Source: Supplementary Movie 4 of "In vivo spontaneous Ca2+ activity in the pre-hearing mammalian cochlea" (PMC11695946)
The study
The authors surgically expose the apical coil of the cochlea in live mice under isoflurane, keep the membranes sealing the cochlear partition intact, and use two-photon microscopy to image calcium in inner hair cells, supporting cells or nerve terminals at different postnatal ages. Hearing starts at about postnatal day 12-13.

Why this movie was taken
It is the P14 recording in the part of the study that follows supporting-cell calcium with age. The mouse is GCaMP6f(fl/fl) Pax2-Cre(+/-). GCaMP6f (grey, brighter when calcium rises) is expressed in supporting cells and, to some extent, hair cells; Pax2-Cre acts in most inner ear cells. An opening title card precedes a single greyscale panel; its wording is only a label. No structures are labelled. The clock at top left is in seconds and reads 92 s at the end; playback is 3x speed. Scale bar 20 µm. Apparent freezes are still images replacing frames with motion artefacts.

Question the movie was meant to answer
Is there any calcium activity in this epithelium at P14, and if so, where, when and how far does it extend?

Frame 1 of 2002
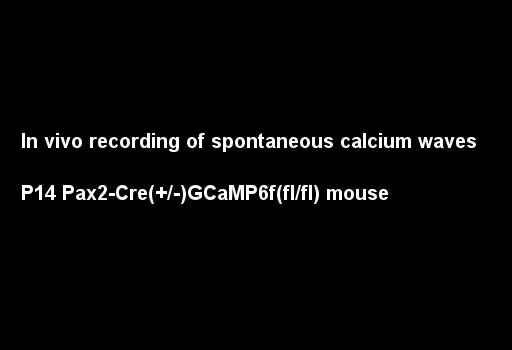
The system is the sensory epithelium of the apical cochlea just after hearing begins. Inner hair cells release glutamate onto auditory nerve terminals, surrounded by supporting cells coupled through connexin 26 and 30 gap junctions. In the immature cochlea, other work shows that supporting cells of the greater epithelial ridge (Kölliker's organ), on the modiolar side of the inner hair cells, release ATP through connexin hemichannels. ATP acts on purinergic receptors, chiefly P2Y1, to raise IP3 and free calcium from the endoplasmic reticulum. The signal passes between cells as a wave, and the accompanying potassium efflux depolarises nearby inner hair cells, so the auditory pathway fires before sound can drive it. Around hearing onset the ridge is remodelled into the inner sulcus, and this activity is expected to decline.

At P14, then, the recording tests whether the epithelium still generates calcium signals once sound can take over. GCaMP6f will report calcium mainly in supporting cells, with some hair-cell contribution, in a living animal whose cochlear partition remains sealed.

The tissue's state is still unknown: this frame is only a title card and shows no cells. Its phrase "spontaneous calcium waves" names the subject but is not evidence that waves occur at this age.

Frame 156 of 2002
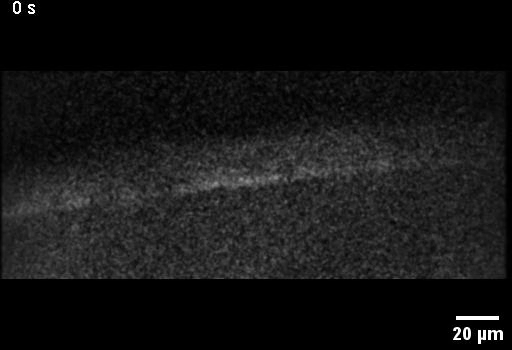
The P14 epithelium comes into view for the first time, at 0 s, and most of it appears close to resting calcium. GCaMP6f is dim in low calcium, and the cells barely rise above the noise except in a narrow strip, a few micrometres wide, running along the field. A fainter zone about 20 µm wide borders one side of it, giving way to near-darkness. The opposite flank is an even haze about twice as bright as that dark side, probably GCaMP6f-expressing tissue outside the focal plane.

The strip probably follows the long axis of the organ of Corti, perhaps inner hair cells with the inner phalangeal and border cells that wrap them, but single cells cannot be resolved. Which flank faces the modiolus, where the ridge is thinning into the inner sulcus, cannot be told from this frame.

The strip's brightest stretch, about 50 µm long, is not yet evidence of a calcium rise: higher expression, denser cells or a tilted epithelium would look the same. This frame provides the baseline; only a later rise and fall would show signalling.

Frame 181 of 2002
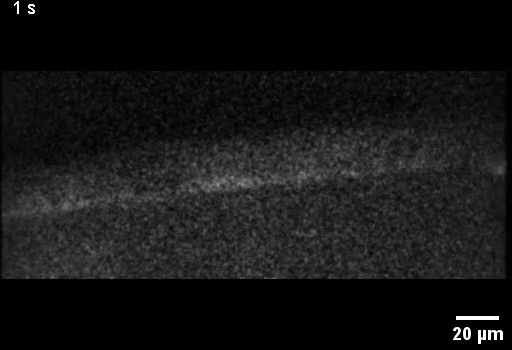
Most of the P14 epithelium stays near resting calcium through the first second, but cells at one end of the strip may be starting a local rise. A spot roughly 5 µm across, cut off by the field edge, brightens roughly in line with the strip; it was absent at 0 s and stands out only at the end of the interval. If it is calcium, the likely source is one or a few supporting cells beside the inner hair cells releasing calcium from their stores, possibly after ATP acts on P2Y receptors. A hair cell, or the edge of a wave begun outside the field, would look the same, as would tissue moving into view. Persistence or spread along the strip would favour signalling.

Elsewhere, the long central stretch only flickers in brightness and does not grow, which favours steady GCaMP6f fluorescence over a transient there. No wave is crossing the epithelium so far.

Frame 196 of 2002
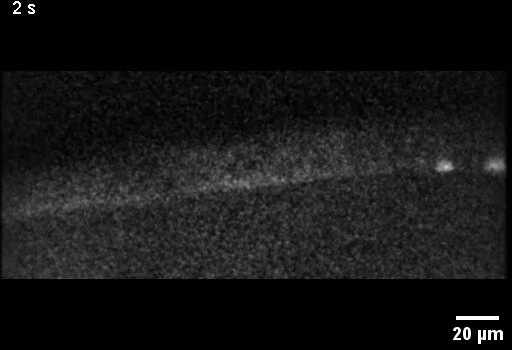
Two separate places in the P14 epithelium now appear to be raising calcium, which strengthens the case for real activity after hearing onset. The cells at the field edge have stayed bright and become clearer. About 24 µm away along the same line, a second source about 8 µm across rises from barely visible to bright within a few tenths of a second, then holds. That size fits one cell or a small part of a cell group, probably supporting cells around the inner hair cells releasing stored calcium, though a hair cell remains possible.

The tissue between them stays dim, so no continuous wavefront is visible. The lag of roughly half a second would need a speed near 50 µm/s, faster than the roughly 5-15 µm/s reported for immature cochlear waves. Independent firing, a shared trigger or a link outside the focal plane is therefore more likely. Tissue movement into focus is less likely but not excluded. The rest of the strip stays near baseline.

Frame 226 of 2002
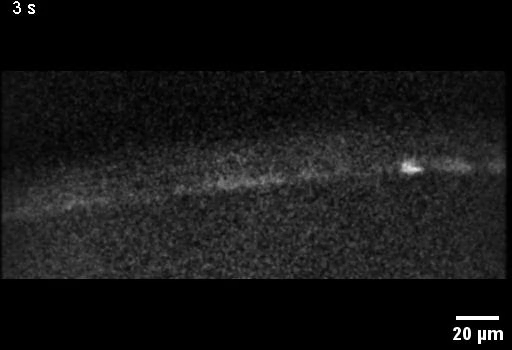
The P14 epithelium now behaves as if a calcium signal is passing from cell to cell along the strip. Strong activity shifts roughly 16 µm inward to a new source about 10 µm long, while the edge cells dim and the previous source gives way to a weaker stretch beside it. Calcium is therefore rising ahead and falling behind, and the steady central stretch argues against the whole tissue having slid.

A repeated still image hides the second in which the new source appears, so the step from the previous site is only bounded, at about 10-23 µm/s. The lower part of that range fits immature waves. This weakens my earlier preference for independent firing; a patchy wave entering from outside the field now looks more likely, though staggered firing of neighbours is not excluded. ATP acting on P2Y receptors, or IP3 crossing gap junctions, could carry it, but neither is tested here. Activity stays within the narrow strip and does not spread into the bordering zone, suggesting that only a thin row of cells, probably supporting cells, is responding.

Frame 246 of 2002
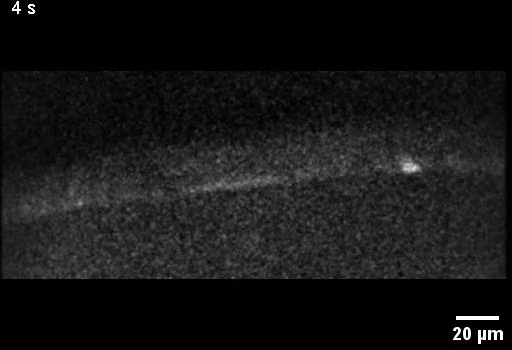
The calcium signal has stopped advancing and is contracting to one small site. Even at 10 µm/s it should have moved about another 10 µm over this second, yet the leading source stays in place, about 9 µm long, and no cells ahead of it rise. Behind it, the weaker stretch fades nearly to baseline, so those cells are probably clearing calcium back into stores or out of the cell while the last site still holds it high. The source loses brightness at the end and extends slightly toward the bordering zone, perhaps as calcium reaches another part of the same cell or a close neighbour.

The visible signal has therefore covered only about 45 µm from the field edge. A wave that is failing to regenerate would do this, perhaps because too little ATP or IP3 reaches the next cells, but a few neighbours firing in sequence fits equally well. The central stretch still shows no rise.

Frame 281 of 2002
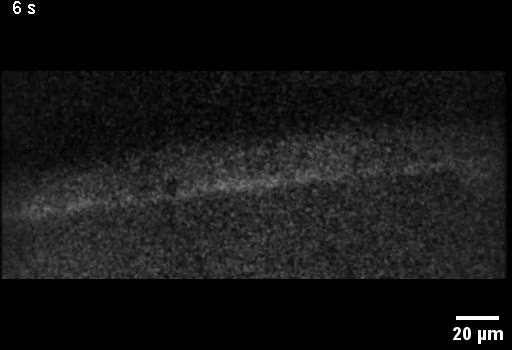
The last active strip cells return to rest as a slower signal appears beside them. The leading source fades in place to about half its peak within a second, and after a repeated still image is nearly gone at 6 s. No strip cell ahead lights up. GCaMP6f itself decays within a few tenths of a second in other cells, so this fade probably follows the cell's own clearance by SERCA and plasma membrane pumps. The rise and fall at a fixed site supports real calcium signalling. The event lasted about 5 s, within roughly 45 µm of the field edge.

By about 6 s, cells near that edge have started a broad, faint rise. It is absent at 5.2 s, about 20 µm across, and lies on the hazy flank opposite the bordering zone. It spans several cell widths and has soft borders, as out-of-focus tissue would, so it may be a group of supporting cells at another depth. Spread from the strip cells is possible, but so is a separate wave entering the field; a fluorescent body drifting in would look similar. The central stretch shows no comparable rise.

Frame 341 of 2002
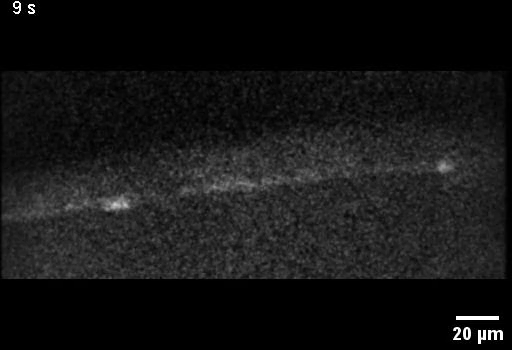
The P14 epithelium stays active beside the strip, and then strip cells fire again. Between 6 and 8 s the broad, faint rise on the hazy flank peaks near the field edge, almost half above its resting level, and begins to reach tissue about 10 µm further inward. A group of supporting cells outside the focal plane, passing calcium slowly between neighbours, would look like this.

At 9 s two sharp sources, about 11 and 8 µm across, are present on the strip, roughly 150 µm apart on either side of the central stretch. A repeated still image hides their onset, within the previous second. A wave at 10-15 µm/s would need more than 10 s to link them, so these are probably separate local events, each in one or a few supporting cells releasing stored calcium, though a common trigger is possible. Inner hair cells could produce similarly small spots.

One source reuses a site from the first event and lies beside the broad rise, so ATP or IP3 from that flank may have triggered it. The other has no such neighbour. The strip's contrast is unchanged as they appear, so refocusing explains them poorly.

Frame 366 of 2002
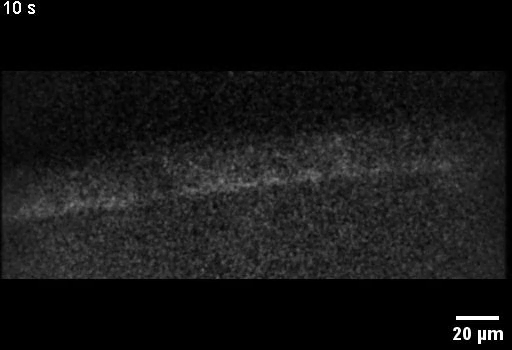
The two sharp strip events end where they began, while the fainter signal on the hazy flank keeps moving. The source nearer the broad rise dims first, losing most of its brightness within about half a second. The larger one, at the opposite end, holds longer, then sinks to about a quarter of its peak by just over 1 s. Neither recruits neighbours along the strip. The quicker fall is close to GCaMP6f's own decay, so calcium there may have dropped faster than the signal shows. The staggered endings suggest that each site clears its own calcium, probably through store and plasma membrane pumps.

On the hazy flank, the broad rise now peaks about 12 µm further inward than at 7-8 s, and its first site is fading. Calcium is therefore rising ahead and falling behind at roughly 4 µm/s, as a slow wave through coupled supporting cells would. The sharp strip cell beside it fell silent while the wave was still passing, so the wave may have helped trigger that cell but did not hold its calcium high.

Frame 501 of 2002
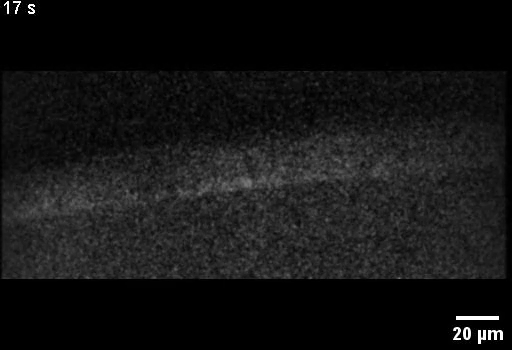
A slow, faint calcium wave continues along the hazy flank of the P14 epithelium while the strip itself rests. The broad rise peaks about 24 µm from the field edge region where it began by 13-14 s and about 36 µm from it by 16-17 s, with the tissue behind returning toward baseline. The advance is between 4 and 5 µm/s, slower than the apparent steps in the first strip event. The rise weakens as it goes, from almost half to under a fifth above rest, and becomes broader. Either fewer cells respond or the active cells lie deeper.

In the adult organ of Corti, supporting cells carry damage-evoked, ATP-sensitive waves at about 6-7 µm/s and slower gap-junction-dependent waves at 1-3 µm/s, notably in the inner sulcus and Deiters' cells [PMC6312409]. This one lies between those classes, so its speed alone does not identify the carrier. A drifting fluorescent body outside focus is less likely but not excluded.

Along the strip, the larger site's remnant fades by 12 s and no new source appears; the central stretch only flickers. The bordering zone shows no distinct event.

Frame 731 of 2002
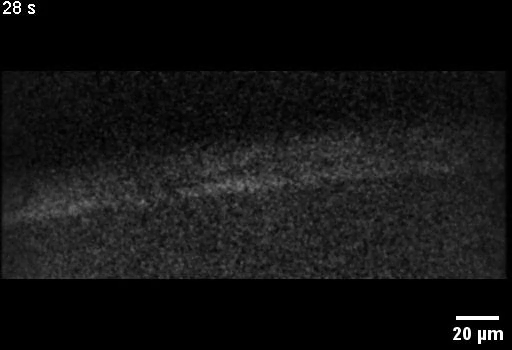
The slow wave on the hazy flank of the P14 epithelium travels a little further and then fades out. It peaks about 60 µm inward of its first site at around 20 s, keeping its 4-5 µm/s pace, and by then rises less than a fifth above rest. A weaker rise some 35 µm further on, at about 24 s, may be its continuation, but it is close to the noise. By 28 s the flank is near baseline. The wave therefore appears to lose strength rather than regenerate fully from cell to cell, perhaps because too little ATP or IP3 reaches the next supporting cells; sinking out of focus would look the same.

The strip beside it stays near resting calcium throughout, with no sharp source for about 16 s. The wave passes part of the central stretch without setting off a visible event there, so its arrival is not sufficient to fire strip cells. They may need a stronger stimulus, or the wave may run in cells that contact them poorly. A single-cell transient of a second or less could still have been missed. The bordering zone remains without a distinct event.

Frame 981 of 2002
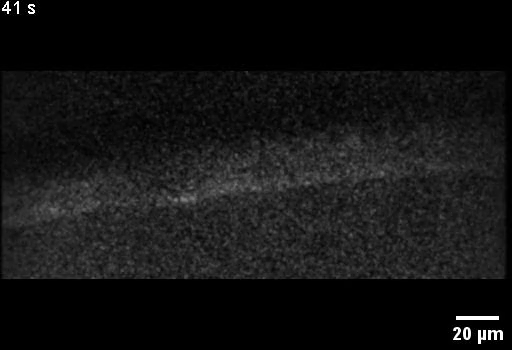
The P14 epithelium stays quiet for about 11 more seconds, then cells at one end of the central stretch appear to raise calcium. A compact source about 11-13 µm long and a few micrometres wide stands out at 41 s but was not distinct at 39 s, so the rise took at most about 2 s. It lies roughly 80-85 µm from the nearer field edge, in a dim gap of the strip, which therefore does contain cells carrying GCaMP6f.

At 10-15 µm/s, a wave along the strip from that edge would have been visibly under way at 39 s, but none was. The slow wave on the hazy flank had faded from clear view more than 10 s earlier and well short of here; a continuation too faint to see is possible but untested. The signal therefore probably began locally, in one or a few supporting cells releasing stored calcium, though an inner hair cell would look similar. The strip's contrast has not changed, so refocusing explains it poorly; a fall at the same site would favour calcium further. After almost 30 s without a sharp strip event, a new site supports infrequent triggering rather than lost signalling ability.

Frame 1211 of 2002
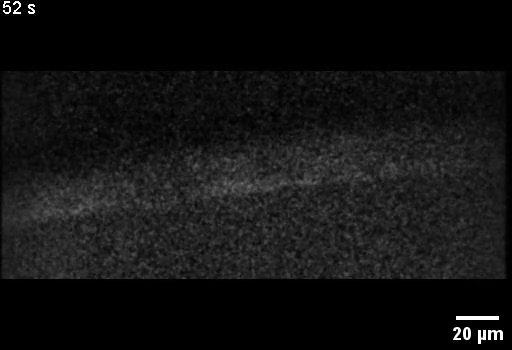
The cells that began to rise at 41 s peak within half a second and return to rest where they started, which favours a local calcium transient over refocusing. They hold their peak until about 42 s, fall to below half of it by 43 s, and are indistinguishable from the dim strip just after 44 s, while the neighbouring central stretch remains just as visible. The event therefore lasted about 2-3 s. Those cells were probably pumping calcium back into stores and out across the plasma membrane.

No front leaves the site. The source widens only from about 13 to 16 µm as it fades, which could be diffusion within the same cells or a weak response in a close neighbour. A weak signal entering the already bright central stretch could be hidden.

From 44 s no further distinct source appears, neither in the strip nor in the bordering zone, and the hazy flank stays near baseline. This P14 epithelium still looks sparsely active, although the triggering cell type remains unresolved.

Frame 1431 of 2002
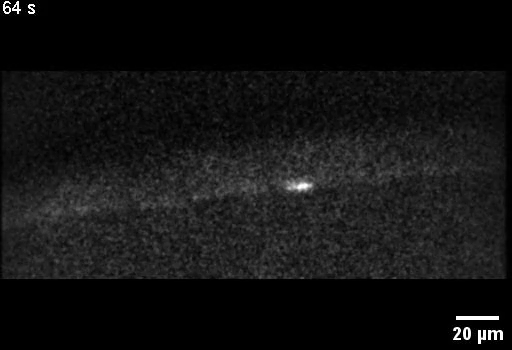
Cells in the P14 epithelium have mounted a strong local calcium rise near the middle of the field, after about 17 s without a distinct event. A source about 13 µm long and 4-5 µm wide is absent at 62 s and bright at 64 s, so calcium rose within about 2 s. It lies within or at one end of the central stretch, the first convincing rise there, showing that this steadily fluorescent region also contains responsive cells.

The rest of the strip is no brighter or sharper, so refocusing explains this source poorly. A wave at 10-15 µm/s would have needed at least 6 s from the nearer field edge, and none was under way at 62 s, so local initiation is likely. One or a few supporting cells have probably released stored calcium, perhaps after ATP acted on P2Y receptors, though an inner hair cell remains possible. Neighbouring cells and the bordering zone have not joined, but the signal may be too young to have spread.

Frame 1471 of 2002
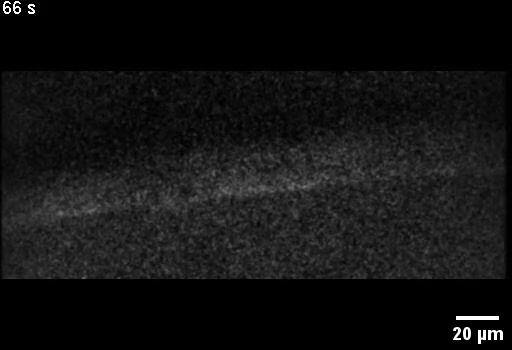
The cells that raised calcium at 64 s hold it high for most of a second without recruiting strip neighbours, then return to baseline by 66 s. A wave at 10-15 µm/s should have moved 8 µm or more during that plateau, yet the active site stays about 10-11 µm long and the bordering zone remains quiet. This strong signal therefore stayed local, perhaps because too little ATP or IP3 reached adjacent supporting cells, or because they responded weakly.

The fall takes at most about 1 s; a repeated still image from 64.7 to 65.5 s hides its exact course. GCaMP6f's own decay could account for part of that time, so calcium may have been cleared faster than the signal shows. The rest of the strip remains visible at 66 s, so loss of the whole tissue from focus is not the cause. A faint line through the former site could be residual calcium or baseline fluorescence.

About 60 µm away, nearer one field edge, the hazy flank also seems to be brightening faintly and broadly. The strip between shows no wave, so a link to the sharp event is unproven; a shared trigger or coincidence is as likely.

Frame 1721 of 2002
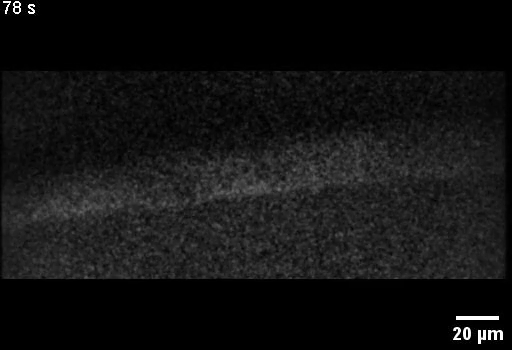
The strip of the P14 epithelium rests for these 12 s, but tissue on the hazy flank raises calcium slowly near one end of the field. This broad, faint rise, roughly 20 µm across and 12-15% above rest, is strongest at 66-68 s, some 60 µm from the former strip source, and fades by about 72 s. It lasts several times longer than the sharp strip events and is as soft-edged as the earlier flank wave, so it is probably another group of supporting cells outside the focal plane. Unlike that wave, it shows no convincing travel; it mostly rises and falls in place. Slow ATP or IP3 signalling within a coupled group would fit, but neither is measured.

No front leaves the strip site that fired at 64 s, so its failure to spread along the strip was not simply a delay. The faint line I left open at 66 s is better read as baseline GCaMP6f fluorescence: a similar ridge persists through the central stretch to 78 s, with patches that brighten and dim without any one site growing. The bordering zone shows no distinct event. A brief one-cell transient could still have been missed.

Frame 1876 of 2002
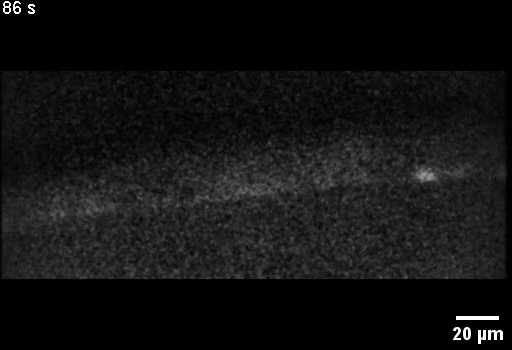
After about 15 s without a strip event, cells near one end of the strip produce a local calcium rise, then a second round that seems to pass inward. The first, about 9 µm long and 20 µm from the field edge, begins at 81 s, is bright by 81.4 s and is gone by 83 s. The strip is quiet until a repeated still image at 84.4 s. When it clears at 85.2 s, the same site is active again, with a weak signal at the edge. Within half a second a source about 10 µm long lights up roughly 17 µm further inward, and the outer site dims as it strengthens.

The first event therefore did not spread, but the second round looks like a short relay. Its onset at the outer site is hidden, so the speed is only bounded, at roughly 14 µm/s or faster. ATP or IP3 passing between supporting cells could carry it; a shared trigger or an inner hair cell source is possible. The rest of the strip does not sharpen, which argues against refocusing.

My emphasis on rare, isolated events was too simple: as in the first 10 s, nearby events cluster, perhaps because ATP release persists locally. The bordering zone remains quiet.

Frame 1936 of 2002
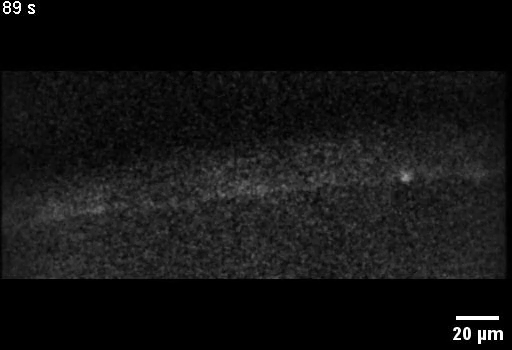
The cluster is still growing: supporting cells along the strip appear to fire in turn, so the 86 s signal did not simply die out. Its source dims by 87 s, as cells presumably clear calcium, while a weaker source appears about 26 µm away, near the field edge. At about 88 s a compact site, about 7 µm across, is present about 10 µm inward of the first and remains bright at 89 s as the edge source fades. A repeated still image hides a little over a second, so its onset falls somewhere between 87 and 88.2 s.

The inward step fits a short-range relay at about 3-6 µm/s, perhaps by ATP or IP3. That is close to the pace of the earlier wave on the hazy flank, though no clear rise is visible there now. The edge source fits less well, since the cells between stay dim, so independent firing or a shared trigger remains possible. The edge source holds position as the inward site appears, which argues against the tissue sliding.

My emphasis on failure to recruit neighbours was therefore too strong, although activity remains patchy and confined to the strip. Spots this small could also be inner hair cells.

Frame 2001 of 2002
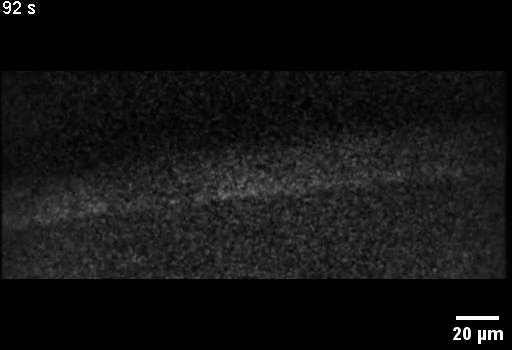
The cells pass calcium one more short step along the strip, and then this cluster ends. The site active at 89 s weakens, and by 90 s a brighter source about 12 µm long sits about 8 µm further inward, with a faint tail over the former site. The central stretch does not shift with it, so sliding tissue is unlikely. Two successive inward steps, about 17 µm over 4 s, strengthen the case for a short-range relay at about 4 µm/s, perhaps by ATP or IP3, though independent firing is not excluded. The source then stays in place and is gone by 91 s, a fall of at most about 1 s because a repeated still image hides its course. No cells further inward respond by 92 s.

This P14 epithelium therefore still raises calcium in two ways: sharp, sometimes clustered events extending at most about 45 µm along the narrow strip, and faint, broad signals on the hazy flank, one of which travelled about 60 µm at 4-5 µm/s before fading. No wave crossed the whole field, and the bordering zone stayed quiet. Brief, short-range signalling fits a decline around hearing onset, but this movie alone cannot show one. Its images do not settle which cell type fires in the strip.

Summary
In the immature cochlea, other work shows supporting cells releasing ATP, which acts on P2Y receptors to free stored calcium. The signal spreads between cells and excites nearby inner hair cells before sound can. In this P14 epithelium, GCaMP6f shows mostly resting calcium, with two kinds of rise: brief, sharp ones in a narrow strip, probably at the inner hair cells and their surrounding supporting cells, and faint, broad ones on the hazy flank opposite the bordering zone.

From about 1 to 6 s, strip activity enters at one field edge, advances patchily and stalls within about 45 µm. A broad rise then appears beside that edge at about 6 s and moves inward about 60 µm at 4-5 µm/s, weakening until it is lost after about 20-24 s. Two strip sites about 150 µm apart fire around 9 s, one of them beside this wave. Local strip events follow at 41-44 s and 63-66 s. A second broad flank rise, about 20 µm across, lasts from about 63 to 72 s and stays in place. From 81 to 91 s, strip cells near one end fire repeatedly, including inward steps. By 92 s the strip is back near baseline. Clearance through store and membrane pumps is presumed, not measured.

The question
The movie answers partly. Calcium activity persists at P14: frames 181-246, 341, 981, 1431 and 1876-2001 cover the periods with sharp rises, and frames 281, 366, 1211 and 1471 their endings; the slow flank signals run through frames 281-731 and 1471-1721. Sharp events usually last about 1.5-5 s, involve sites 7-13 µm long and extend at most about 45 µm. The flank wave is the farthest spread, about 60 µm and possibly 95 µm. No wave crosses the whole roughly 230 µm field, and the bordering zone shows no distinct event.

The authors' movie legend describes these as signals in individual supporting cells around the inner hair cells; the images alone cannot confirm the cell type, nor which flank faces the modiolus. Repeated still images replace about 28% of the recording, so many onsets and falls are uncertain by about a second, and subsecond signals may be missing. The movie cannot by itself show a decline with age.

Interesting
1. A slow, faint wave beside the strip (6-24 s). At 4-5 µm/s it lies between the adult cochlea's gap-junction-dependent waves (1-3 µm/s, in inner sulcus and Deiters' cells) and its damage-evoked ATP-sensitive waves (about 6-7 µm/s) [PMC6312409]. Confidence is high for a moving signal, moderate for calcium in out-of-focus cells (a drifting fluorescent body is the main alternative), low for mechanism. Test with focal stacks, P2Y1 blockade and gap-junction blockade.

2. Short, stalling strip relays (1-6 s and 85-91 s). Regeneration between cells may persist but fail after a few steps, perhaps from too little ATP or IP3. The last steps, about 17 µm in 4 s, match the flank wave's pace. Confidence is moderate for sequential firing, low for mechanism. Test with local ATP puffs at P7 and P14, measuring spread.

3. Coupling and clustering. One strip site re-fired at 9 s as the flank wave passed it, but the wave later passed other strip cells without effect, and a distant site fired without it. Events also group within the first and last 10 s. A trigger, lingering ATP or chance could explain this. Confidence is low. Test with longer recordings against shuffled event times, an ATP sensor and cell-type-specific GCaMP.

